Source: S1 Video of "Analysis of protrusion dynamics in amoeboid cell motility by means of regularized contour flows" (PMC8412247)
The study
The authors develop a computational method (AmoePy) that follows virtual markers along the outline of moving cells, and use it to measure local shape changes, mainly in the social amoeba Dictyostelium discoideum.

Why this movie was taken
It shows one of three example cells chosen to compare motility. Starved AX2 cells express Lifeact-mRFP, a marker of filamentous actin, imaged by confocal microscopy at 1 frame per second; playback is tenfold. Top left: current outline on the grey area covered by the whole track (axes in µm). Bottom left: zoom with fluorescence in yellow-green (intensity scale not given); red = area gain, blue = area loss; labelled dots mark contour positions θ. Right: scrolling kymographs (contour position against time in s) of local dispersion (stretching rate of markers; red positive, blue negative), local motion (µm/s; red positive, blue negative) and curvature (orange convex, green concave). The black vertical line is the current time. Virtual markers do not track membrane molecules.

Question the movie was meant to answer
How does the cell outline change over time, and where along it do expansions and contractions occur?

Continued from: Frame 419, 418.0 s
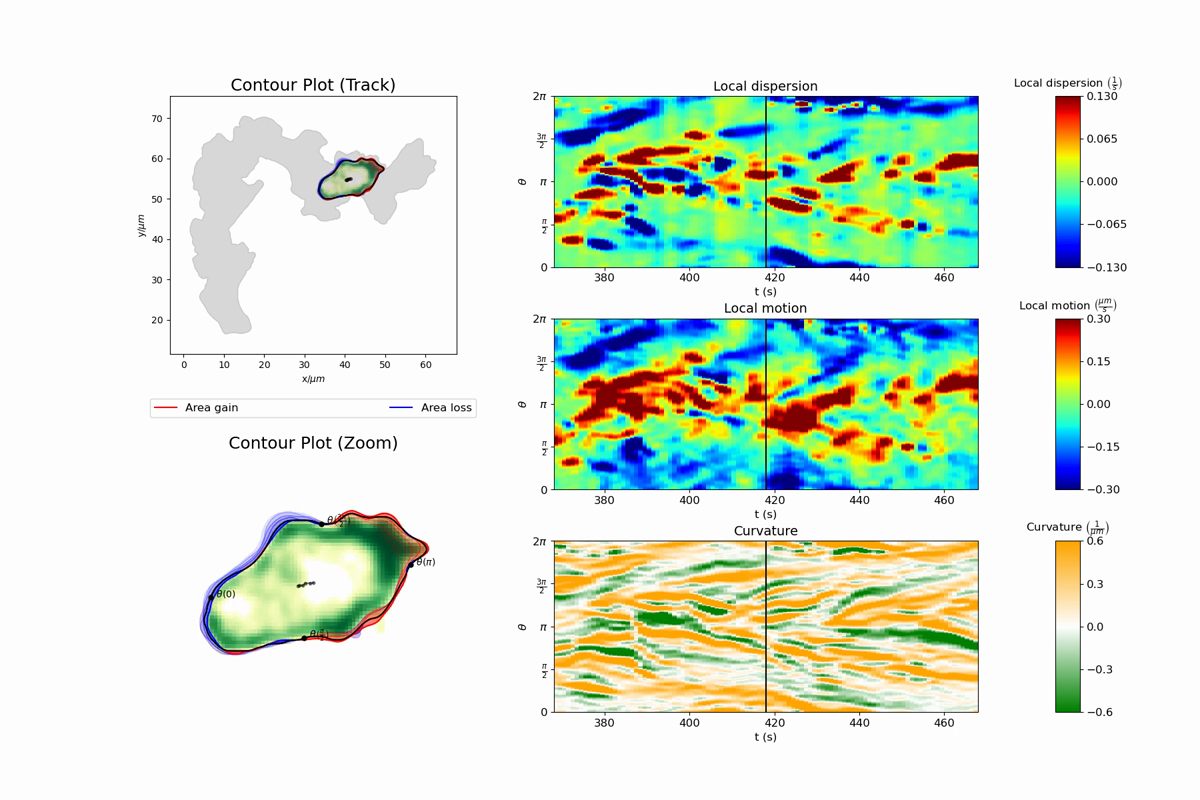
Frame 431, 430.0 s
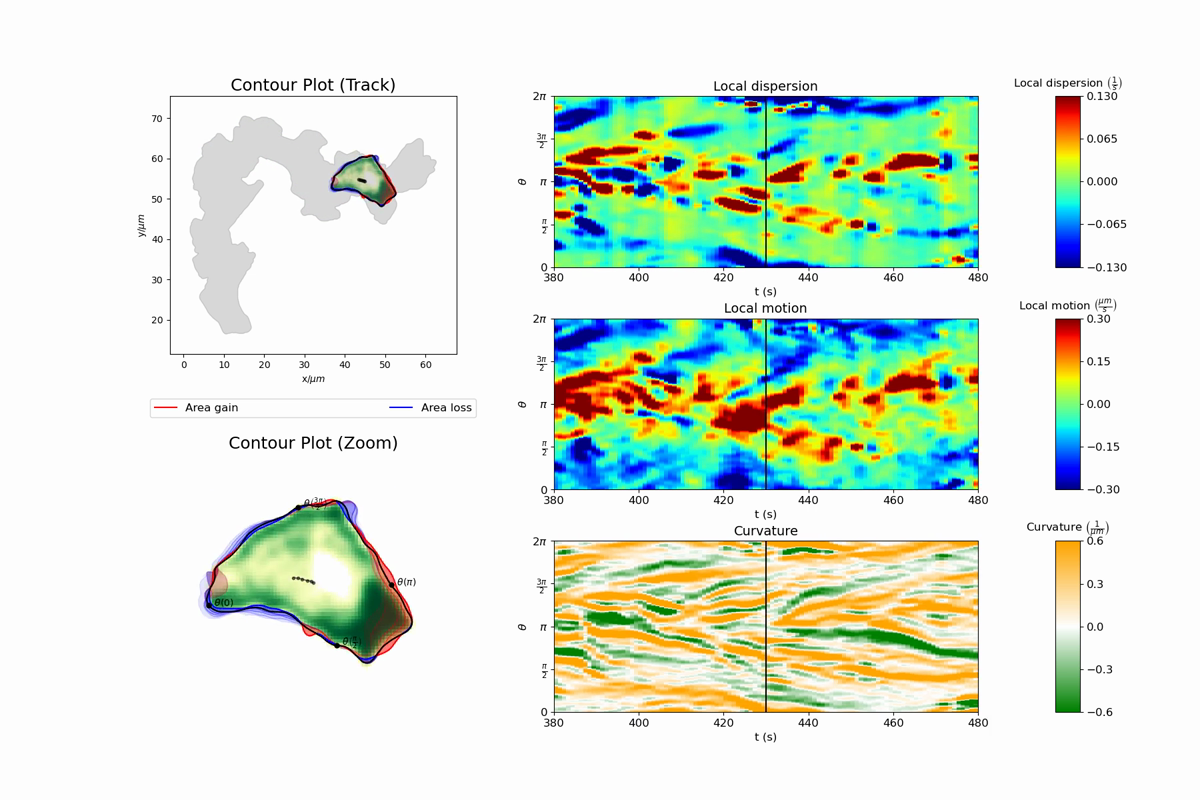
The cell turns toward π/2 by letting its broad, initially F-actin-thin site win over the pointed pseudopod that had been growing faster. That pointed tip was still gaining area at 420 s, but by 422 s it had shrunk to a retracting hook, and by 424 s it was gone. Over the same seconds the edge between π and π/2 advanced into a corner and filled with F-actin, which now forms the densest cap. F-actin probably built up as assembly was sustained there, so its earlier density did not predict the winner. The shoulder toward 3π/2 advanced briefly around 424 s, then narrowed and lost F-actin.

The new corner's π/2 side has begun losing area while its π side still gains, so the advance may already be shifting. The body has followed by 3–4 µm.

At the rear, a round notch cut inward by 426 s and refilled by 430 s, where a pale area had lain. A vacuole or dim cytoplasm excluded from the outline explains this better than contraction followed by protrusion.

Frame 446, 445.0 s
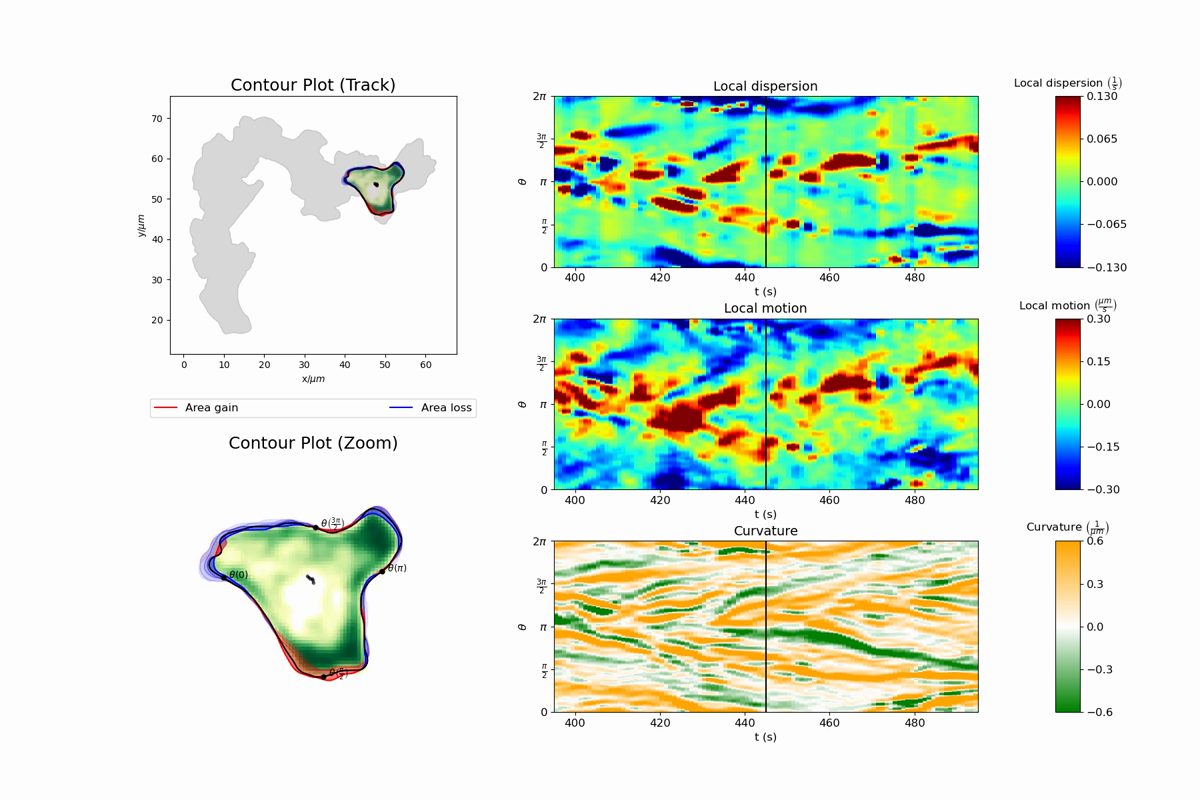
The cell splits its front again, so the win I gave the site near π/2 was brief. By 432 s the advance had spread from the dense corner along its π side, as suspected, and a bud rose there by 435 s. It grew into a rounded lobe between π and 3π/2 that was packed with F-actin by 438 s, probably because actin assembly spread sideways along the existing cap. The π/2 corner also resumed its advance, so activation divided rather than moved.

F-actin first lined the edge between the two sites, but that edge lagged and is now losing area. It may be drawn in by cortical tension as assembly concentrates at the ends. The π lobe slowed by about 442 s and its tip is now retracting, though still F-actin-dense. The π/2 lobe still gains area, mainly on its θ = 0 side.

The rear near θ = 0 narrowed to a small knob by 440 s, then withdrew further. The body moved about 3 µm and is now bending toward π/2, leaving a three-cornered cell.

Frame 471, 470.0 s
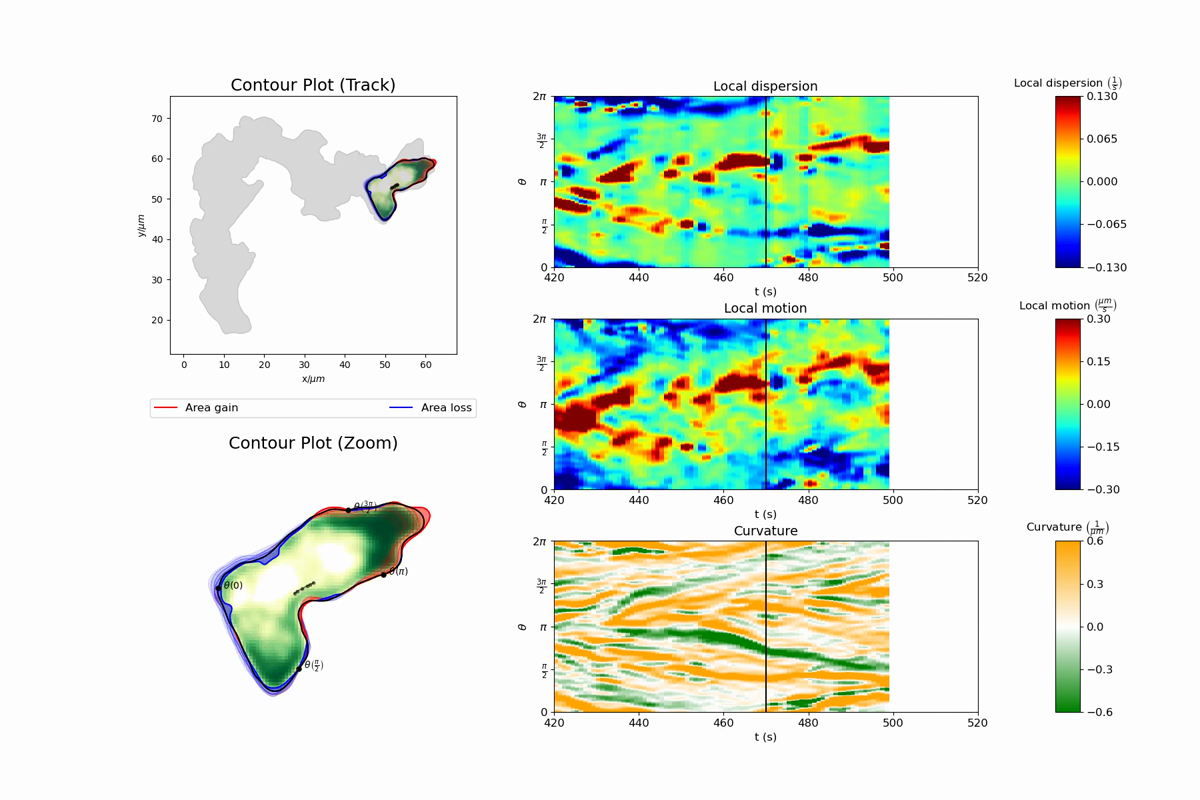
The cell settles its split front in favour of the lobe on the π side, so the bend toward π/2 I described did not last. That lobe's retraction was only a pause. By 449 s it was gaining area again on its π-facing side, and after brief slowing it surged from about 458 s, extending into a long arm with an F-actin-rich cap and strong stretching between π and 3π/2. F-actin in the lobe thinned to a narrow rim by about 450 s, then built up again along the outer edge before the surge. Assembly therefore probably restarted there, perhaps from filaments that had survived the pause.

The π/2 lobe pushed out one small point at about 453 s, lost it by 458 s, and is now retracting around its end. It still holds F-actin, perhaps as lingering filaments or contractile cortex. The cleft between the lobes persists, unlike earlier ones that filled, and keeps the cell bent.

Pale cytoplasm has moved into the arm's base as the θ = 0 rear withdraws, and the body has followed by about 5 µm.

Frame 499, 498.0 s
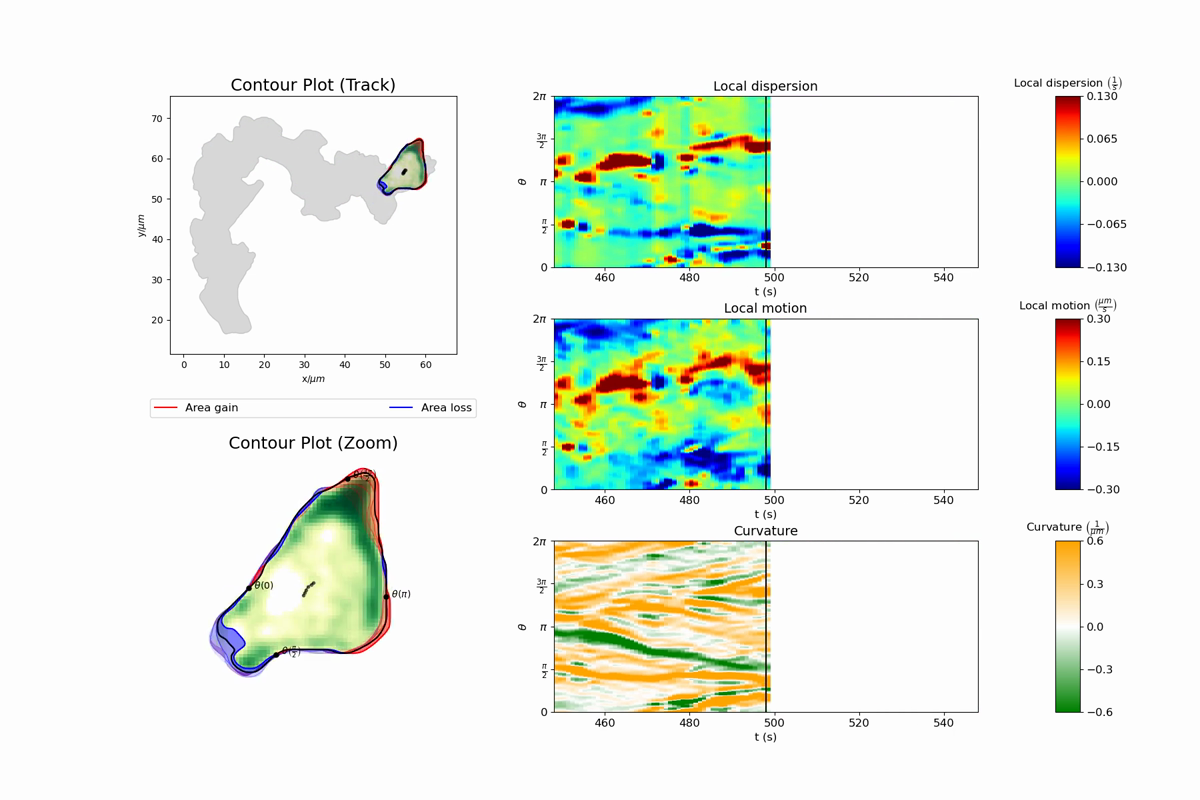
The cell turns toward 3π/2 by moving its front along the F-actin-rich end of the arm, while the old π/2 lobe is absorbed into the rear. The arm's surge ended at about 472 s, when its tip retracted under strong compression. At about 479–480 s two bulges grew from the remaining cap. The one on the π side was lost within about 2 s. The other soon stalled on its π side, while the edge beside it, at 3π/2, kept pushing and became a dense F-actin corner by about 488 s. Actin assembly probably shifted sideways along the cap while cortical tension drew in the rivals. The corner now gains area on its π-facing side, and the edge around π, which had been retracting, advances slowly again.

The π/2 lobe withdrew quickly from about 475 s and its F-actin dwindled. The cleft I described as persistent thus disappeared, mainly because the lobe beside it was pulled in. The body moved about 4 µm.

The tail between θ = 0 and π/2 narrows, but its notch came and went, so the latest deep cut may partly reflect dim cytoplasm excluded from the outline.

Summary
This Dictyostelium cell crawls by renewing its F-actin-rich front while its rear withdraws. Probably Arp2/3-driven actin assembly pushes the front and myosin II contracts the rear, but only F-actin is labelled. At 0 s the cell was polarized, with one cap near 3π/2. From about 32 s the front repeatedly split into rival pseudopods. Usually one grew while the other stalled and was drawn in, which steered the cell. The body nearly stopped near 45–50, 165–178 and 225–232 s, while the front reoriented. Single fronts led at about 269 and 307 s. Between them, at 290 s, a flank lobe took over and turned the cell sharply. The front split again at 311–329 s. By 364 s protrusions at opposite ends had stretched the cell into a spindle; both gave way, and by 382 s a broad front had formed along the flank between them. Splitting, cleft filling and stalls followed until 445 s, then one arm surged at 458–472 s and a corner near 3π/2 took over by 498 s. The cell ended roughly 56 µm from its start.

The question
The movie answers this clearly for large shape changes and partly for the most local ones. Expansion comes in bursts lasting seconds to tens of seconds, mostly on one or two pseudopods at F-actin-rich edges. Contraction occurs along the opposite rear and in losing pseudopods. These sites shift along the outline: gain is near 3π/2 at 0 s, faces the cleft between π and π/2 at 329 s, lies around π at 405 s, and is near 3π/2 and below π at 498 s. The kymographs show matching bands of motion. The thin spikes at 231 and 261 s and the brief rear notches may be outline or focal-plane effects. One confocal plane cannot show causes.

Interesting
1. F-actin density usually marks advance, but with a lag and exceptions. The densest tenth of the edge was moving outward about 80% of the time, the palest quarter about 7%, and density matched motion about 5 s earlier better than later motion. Yet dense edges stalled or retracted (204, 301 and 412 s), and an F-actin-thin site won at 418–430 s. In other cells, F-actin falls about 3 s before a losing pseudopod stops, and myosin builds up just before it retracts (PMC7877599). Dense, retracting edges may hold lingering or contractile actin. I am confident of the pattern in this cell, not its cause. Imaging Lifeact with SCAR/WAVE and myosin II reporters would test it.

2. New fronts often start beside existing F-actin (84, 283 s and the π/2-side bulge at 376 s), as expected when most pseudopods arise by splitting (about 85% in starved cells, PMC7877599). Others began on F-actin-poor edges (the small lobe at 288 s and the 3π/2-side bulge at 376 s), and a recently retracting edge protruded again by 361 s. I am moderately sure of this mix. Ras and PIP3 reporters should show whether activation precedes the bulge on both kinds of edge, and local optogenetic Ras activation could test whether recently retracted edges respond differently.

3. A pale, round rear area grew over tens of seconds to about 2–2.5 µm across and then vanished within seconds near 182, 284 and 380 s. Transient notches appeared where it met the edge (for example 107, 116, 242 and 280 s). Contractile vacuoles sit at the rear of migrating Dictyostelium (PMC9344532) and, in cells placed in water, last about 30–120 s (PMC7262877), so filling and emptying fits; dim cytoplasm or focus remains possible. My confidence in a vacuole is moderate. Dajumin-GFP with a membrane marker, imaged in z-stacks, would distinguish them.

